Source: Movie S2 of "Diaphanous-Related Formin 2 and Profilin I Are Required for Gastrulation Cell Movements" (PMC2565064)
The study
The authors inject zebrafish embryos at the one-cell stage with antisense morpholinos against zdia2, a formin gene (formins regulate actin assembly), and examine cell behaviour during epiboly and gastrulation.

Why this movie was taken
It is the knockdown half of a pair; the other movie shows an embryo injected with a standard control morpholino. This embryo received the zdia2 splice-blocking morpholino. It was dechorionated, held in low-melting agarose and filmed from the side at the blastoderm margin, where the marginal deep cells lie, between germ ring and about 70% epiboly. Single panel, grey-scale transmitted light (DIC, 40x water immersion), no fluorescent marker. The animal pole is up and the vegetal pole down. One frame every 10 s for 20 min; the printed clock runs from 00:00 to 20:00 (min:s). No scale bar in the frames.

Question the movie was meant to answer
How do the marginal deep cells move, and what do their shapes and surfaces do, in an embryo injected with the zdia2 morpholino?

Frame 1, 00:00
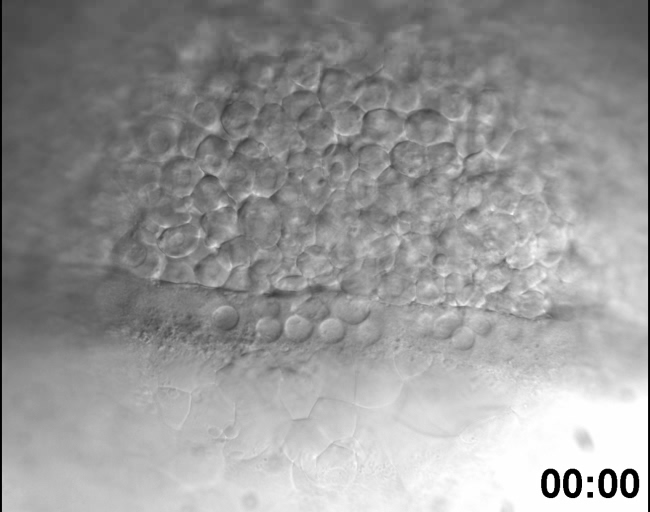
The system is the advancing edge of a zebrafish gastrula. Deep cells, the future germ layers, are packed at the blastoderm margin beneath a thin epithelial enveloping layer, which is hard to pick out here. Vegetal to the sharp margin lies a granular cytoplasmic belt, the external yolk syncytial layer; the smooth round bodies in it are probably its nuclei, and the large polygonal outlines below are yolk globules.

In normal embryos, the enveloping layer and yolk syncytial layer spread vegetally together, while deep cells intercalate, and at the margin move inward to form mesendoderm. Deep cells need cortical actin to hold their shape, adhere and extend protrusions. Formins such as zDia2 nucleate and elongate unbranched actin filaments, with profilin supplying actin monomers, so the knockdown asks which of these behaviours depend on such filaments.

At this moment the marginal deep cells form a cohesive, several-cell-deep mass that reaches the margin. Many are rounded or bluntly polygonal, with bright seams between them, and few obvious long protrusions stand out. A few small round profiles lie among the larger cells; they could be blebs, but also small cells or cells cut off-centre by the focal plane. One still cannot separate a knockdown effect from normal rounded shape; movement and surface activity will have to decide.

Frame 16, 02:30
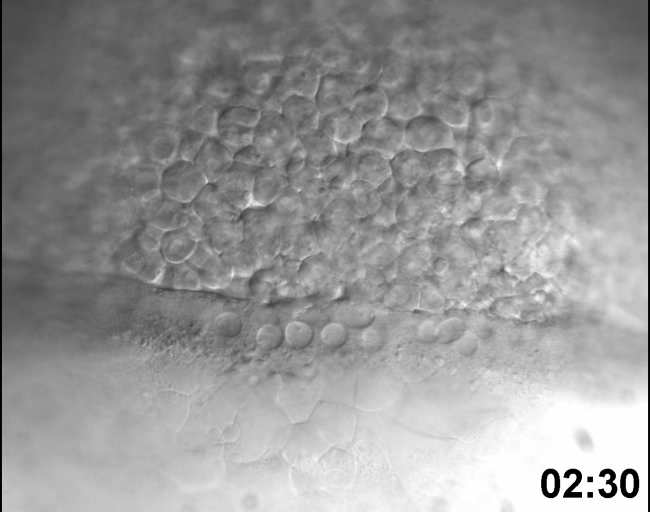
The marginal deep cells are still holding together and exchanging few neighbours. In the more animal rows, the large rounded cells keep their partners along the same seams, and little directed migration or intercalation shows. Deep cells and margin have shifted vegetally by roughly a fifth of a cell diameter and the yolk syncytial nuclei by slightly less. That could be epiboly, but the yolk globules shift a little too, so embryo drift may contribute.

Change is more local near the margin. A flattened cell at the edge fades from view between about 01:20 and 02:00, and nearby outlines become less distinct; those cells may have moved inward, changed shape or simply left the focal plane. Two or three rows in, faint lines begin to converge on one point from about 01:20, probably several cells coming to share a vertex. Farther animalward, a bright-edged gap opens between neighbours, suggesting local remodelling of contacts.

One small round profile near the margin persists throughout. Blebs in other zebrafish cells typically grow and retract within a minute or so, so this one is probably a small cell, a fragment or an off-centre slice. A tiny bead at a junction toward one flank is a better candidate: it appears at about 01:40 and is gone by about 02:20, but it could be membrane crossing focus. Without the control none of this can be assigned to zDia2 loss.

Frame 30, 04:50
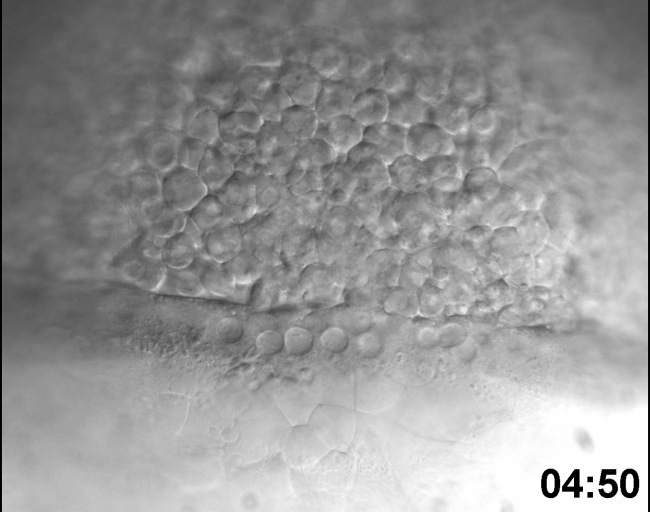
The marginal deep cells remain cohesive, with contacts rearranging locally but no sustained directed migration. The large rounded cells in the more animal rows keep most of the same partners. The bright-edged gap noted earlier dwindles gradually and is nearly gone by 04:50, so the neighbours have probably re-sealed their contact, although a cell sliding in or out of focus could look similar.

Deep cells and margin creep vegetally together by roughly a fifth of a cell diameter, and the yolk syncytial nuclei by about two-thirds as much. The yolk globules move only about a third as far as the deep cells, so slow epiboly now seems more likely than drift alone. Nuclear spacing hardly changes, consistent with the syncytial layer advancing as a unit.

Nearer the margin, several rounded outlines become clearer, perhaps through reshaping or cells entering the focal plane. The small round profile there still persists, further weakening the bleb interpretation. No clear bleb cycle or long protrusion appears, though bleb cycling at out-of-focus surfaces would be missed.

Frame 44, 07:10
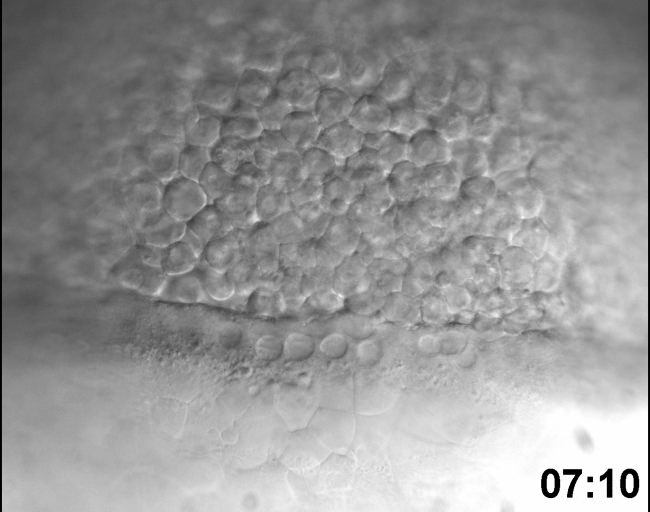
The marginal deep cells keep advancing vegetally as one cohesive mass. The large cells in the animal rows move about a fifth of a cell diameter yet keep nearly all their partners. Margin and syncytial nuclei follow by a similar or slightly smaller amount and the yolk globules by less, which strengthens the case for slow epiboly plus some drift.

Two adjacent cells in the animal rows begin to change differently from the rest. From about 06:00 their smooth interiors give way to a coarse, lumpy texture with a dark knot between them, and this is still there at 07:10. Clustered blebs seen face-on, fragmentation of a dying cell or a change of focal level could each do this; it has already lasted too long for a single bleb.

At the margin, angular cell outlines give way to rounder ones, and a bright gap between two edge cells closes. Cortical tension and renewed contact could do this, though cells entering the focal plane would look similar. A few rows in from the edge, fine lines converge on one point for about two minutes, then fade; these may be cell borders meeting in a brief rosette, or folds in an overlying membrane.

Another small round profile, among the central cells, persists and travels with its neighbours, so it is unlikely to be a cycling bleb. No clear bleb cycle or directed single-cell migration appears.

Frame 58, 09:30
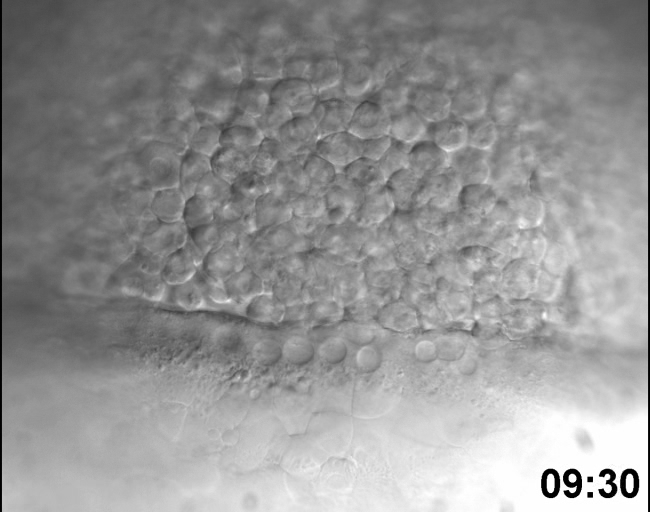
One deep cell divides while the mass around it keeps advancing. At one side of the mass, a large round cell widens along one axis between about 07:40 and 08:00, a partition crosses its middle at 08:10, and by 08:20-08:40 two cells abut there, with clefts at both ends of their shared boundary. Each is about three-quarters as wide as the parent, close to the size expected from halving its volume. Diaphanous-type formins support cytokinesis in other cells, so whatever zDia2 or related formins remain here are enough for this cell to cleave.

In the more animal rows, large cells shift vegetally by about a fifth to a quarter of a diameter with most partners unchanged, and the yolk syncytial nuclei follow by a smaller amount, consistent with continuing slow epiboly. A small wedge-shaped cell profile broadens between larger cells, perhaps by radial intercalation or by a change of focus.

The two lumpy animal-row cells become coarser and more sharply outlined, and the dark knot between them persists, which favours lasting roughness or fragmentation over a bleb cycle. The round profile among the central cells darkens and enlarges slightly over more than two minutes without retracting, slower than a typical bleb. No long protrusion or directed migration is evident.

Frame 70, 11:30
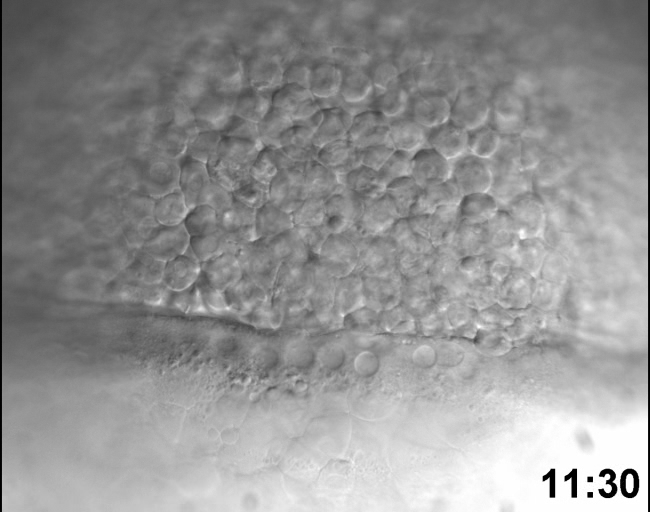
The deep cells continue to advance as one cohesive mass. Rounded cells in the animal rows shift vegetally by about a fifth to a quarter of a diameter, largely keeping their partners, while the yolk syncytial nuclei move about half to two-thirds as far. The deeper yolk globules move only about a quarter as far, so epiboly explains this better than whole-embryo drift.

A few rows in from the margin, several cells still meet at a dark convergence point that appears to be the one that formed early in the movie and has travelled with them. It darkens until about 10:50, then softens without vanishing, so it looks like a long-lived shared vertex whose cleft deepens and relaxes. At one stretch of the edge, a rounded cell now stands clearly past its neighbours onto the syncytial layer.

From about 10:30, tiny round or knobby profiles appear in seams between central cells, some lasting at least 40 seconds. They could be small blebs or protrusions, but no full growth and retraction is resolved. The lumpy pair in the animal rows keeps its coarse texture throughout. The darker round profile simply travels with its neighbours. More animal cells become distinct, partly perhaps from a focus change.

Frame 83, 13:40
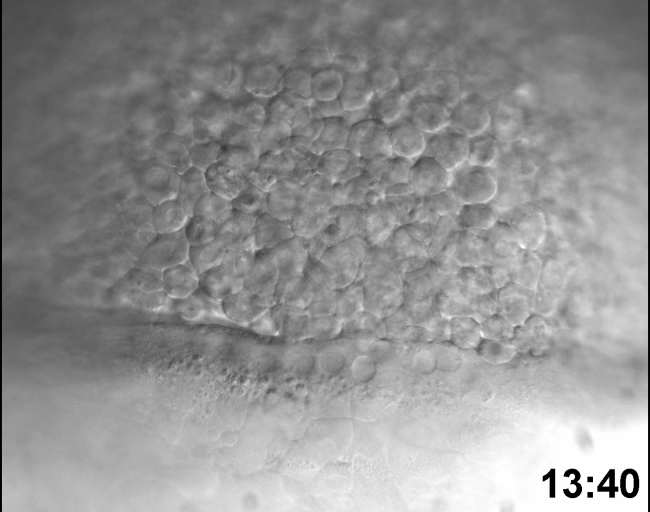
The deep cells keep advancing as one mass, and some now show more surface activity without migrating individually. Cells in the animal rows shift vegetally by about a fifth to a quarter of a diameter, mostly with the same partners. The yolk syncytial nuclei move less, so the deep-cell edge closes on them; the edge cell that had bulged onto the syncytial layer travels along with the mass.

In the animal rows, one cell turns lumpy at about 11:50–12:10, shows a small ring within its outline until 13:00, then looks smooth and round by 13:40. Blebs seen face-on, subsiding as cortical actin reassembles, could do this, but so could mitotic rounding or a focus change. A knot between central cells persists from 12:40, slow for a single bleb. Nearby, a bright gap widens where large round cells meet, suggesting weaker contact. Elsewhere, one of the long-rough pair stays knobby inside a clearer, rounder outline. Linking any of this to zDia2 loss still needs the control.

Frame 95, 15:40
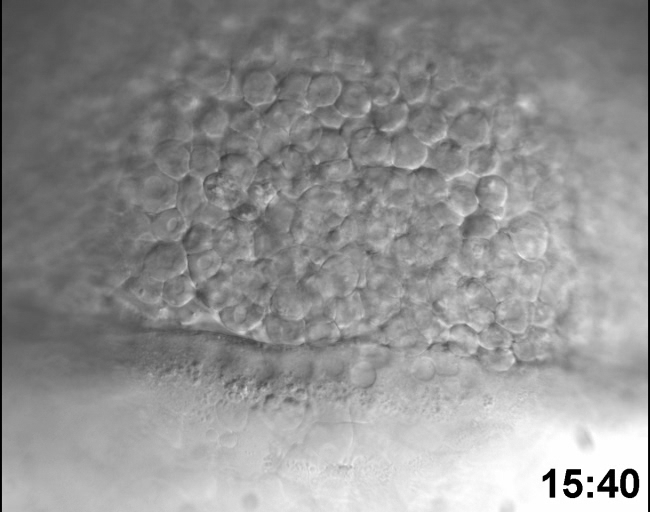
The deep cells keep spreading vegetally as one mass, and another of them divides. A large round cell at one side of the animal rows lengthens at about 14:00–14:10, pinches in from both sides of its middle at 14:20–14:30, and by 14:50 is two abutting cells, each about 0.7 times as wide, on either side of its former centre. They remain so. The furrow is visible this time, so this cell cleaves normally within about a minute; residual zDia2 or other formins evidently suffice, if the knockdown is effective in it. A small knob beside one daughter could be a bleb.

The deep cells move about a fifth of a diameter, and rounded cells fill a bright wedge that had separated part of the edge from the syncytial layer.

The knot between central cells fades by about 14:40, too slowly for a typical bleb. In the animal rows, the knobby cell and its neighbour stay lumpy, perhaps through blebbing or fragmentation. No long protrusion or single-cell migration appears.

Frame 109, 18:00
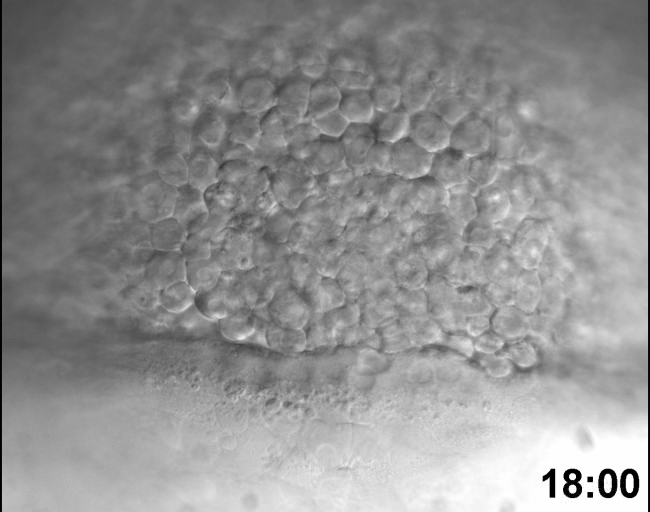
The deep-cell mass keeps advancing, while cells at its edge become rounder and more loosely attached. In the animal rows, large cells move vegetally by about a fifth to a quarter of a diameter; the nearest syncytial nuclei move less, so the edge continues to close on them.

At one end of the margin, flattened cells round up into a bright-edged row by 18:00. At the other, a few small round cells stand apart onto the syncytial layer, and a bright space opens beside them. Weaker adhesion or higher cortical tension could cause both, though a focus change may exaggerate them. An animal-row cleft darkens from about 16:50 to 17:40, then softens, as if a contact opened and re-closed.

At one flank, a large cell becomes a tall oval by 17:40, puts out a rounded bump at its animal end at 17:50 and looks longer and uneven by 18:00. It may be starting to divide, since the cortex often bulges at the poles of dividing cells, but a lone bleb is possible.

The daughters of the earlier division still abut; the knob beside one is no longer distinct. The lumpy pair stays rough, favouring fragmentation or persistent roughness over a single bleb. No long protrusion or migrating cell is evident, and zDia2 dependence still needs the control.

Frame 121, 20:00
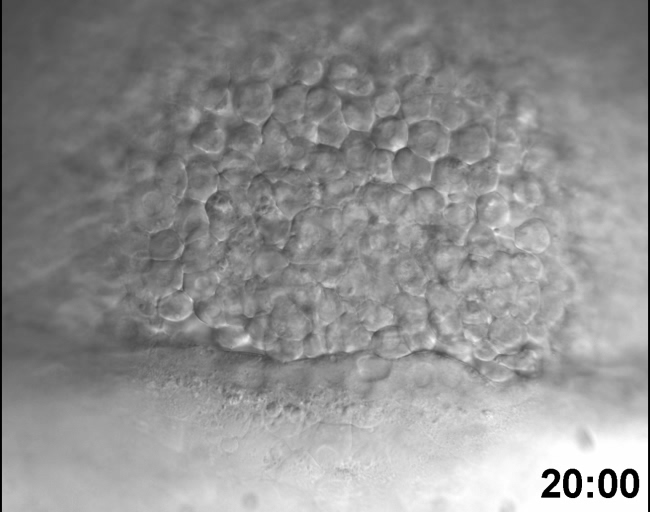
The deep cells keep advancing as one mass, and the long flank cell completes a division. It lengthens further to 18:10, a boundary cuts across it at 18:20, and by 18:30 a smooth sphere and a second, partly covered cell sit end to end in its place. The sphere stays clear and round to 20:00, so this is the third cell here to split in two.

Large cells in the animal rows move vegetally by about a fifth to a quarter of a diameter, mostly with the same partners; the syncytial nuclei move less. The loosened margin tightens only partly. At one end, the small round cells flatten against one another; at the other, a rounded edge cell flattens against the margin. Bright spaces remain beside both at 20:00. Renewed adhesion or crowding from behind could explain the flattening, though focus may contribute; nothing has detached.

The lumpy pair in the animal rows stays rough.

Over 20 minutes, these cells mostly stayed rounded and moved collectively, without clear bleb cycles at the margin, long protrusions or directed single-cell migration. That fits weak actin-driven surface activity, although bulk vegetal movement and cell division both continued; only the control can show which of these depends on zDia2.

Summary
In zebrafish gastrulae, epiboly carries the enveloping layer, yolk syncytial layer and deep cells vegetally. Deep cells rely on adhesion and cortical actin, to which formins such as zDia2 contribute unbranched filaments. Here the deep cells began as a packed, largely rounded mass (00:00) and advanced as one throughout. By 20:00, animal-row cells had moved nearly two cell diameters, the margin about one and a half, the syncytial nuclei a little over one and the yolk globules about half of one, so epiboly explains this better than embryo drift. Contacts opened and closed locally: an early gap had almost gone by 04:50, and the margin loosened around 18:00 and only partly tightened by 20:00. Three cells divided, at about 08:10, 14:20 and 18:20. Two neighbouring animal-row cells turned rough at about 06:00–07:00 and stayed so to the end. Most animal-row cells kept their partners, and no long protrusion or directed single-cell migration was resolved.

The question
The marginal deep cells move steadily and collectively toward the vegetal pole, with only local neighbour changes. Compare 00:00, 11:30 and 20:00: the large animal-row cells mostly keep their neighbours. Cells stay rounded or bluntly polygonal, flattening or bulging at the edge (11:30, 20:00). Surfaces are mostly smooth; knobs and beads appear, but none at the margin completes a clear bleb cycle. In the companion control-morpholino movie, deep cells advance about as fast across the field, but marginal cells repeatedly push out rounded protrusions that come and go within about a minute, and cell outlines remodel faster. So this pair suggests reduced surface activity rather than slower bulk movement. That is only one embryo each, and the control margin borders a clear gap where protrusions are easier to see. Fine protrusions and inward movement stay unresolved at 10 s intervals in one focal plane, and dependence on zDia2 needs more embryos and a rescue.

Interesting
1. The deep-cell edge gains on the syncytial nuclei, and few remain distinct by 15:40–20:00. The two layers may advance at different rates, or cells may cover the nuclei. The narrowing is fairly certain; its cause is not, and focus contributes. Labelling syncytial nuclei and enveloping-layer borders in control and knockdown embryos would test this.

2. Two adjacent animal-row cells stay rough for about thirteen minutes (07:00–20:00). These cells could be dying, fragmenting or persistently blebbing. Persistence is fairly certain, death a guess. Membrane label with annexin V or active-caspase staining would help; p53 co-knockdown would check for morpholino toxicity.

3. Three deep cells split into abutting pairs (08:10–08:40, 14:10–14:50, 18:00–18:30), one with a visible two-sided furrow. Cytokinesis therefore proceeds in this embryo, with remaining zDia2 or other formins. The first two are close to certain and the third, at the edge of focus, probable. Histone and membrane markers, with measured knockdown efficiency and counts of binucleate cells, would test whether any divisions fail.

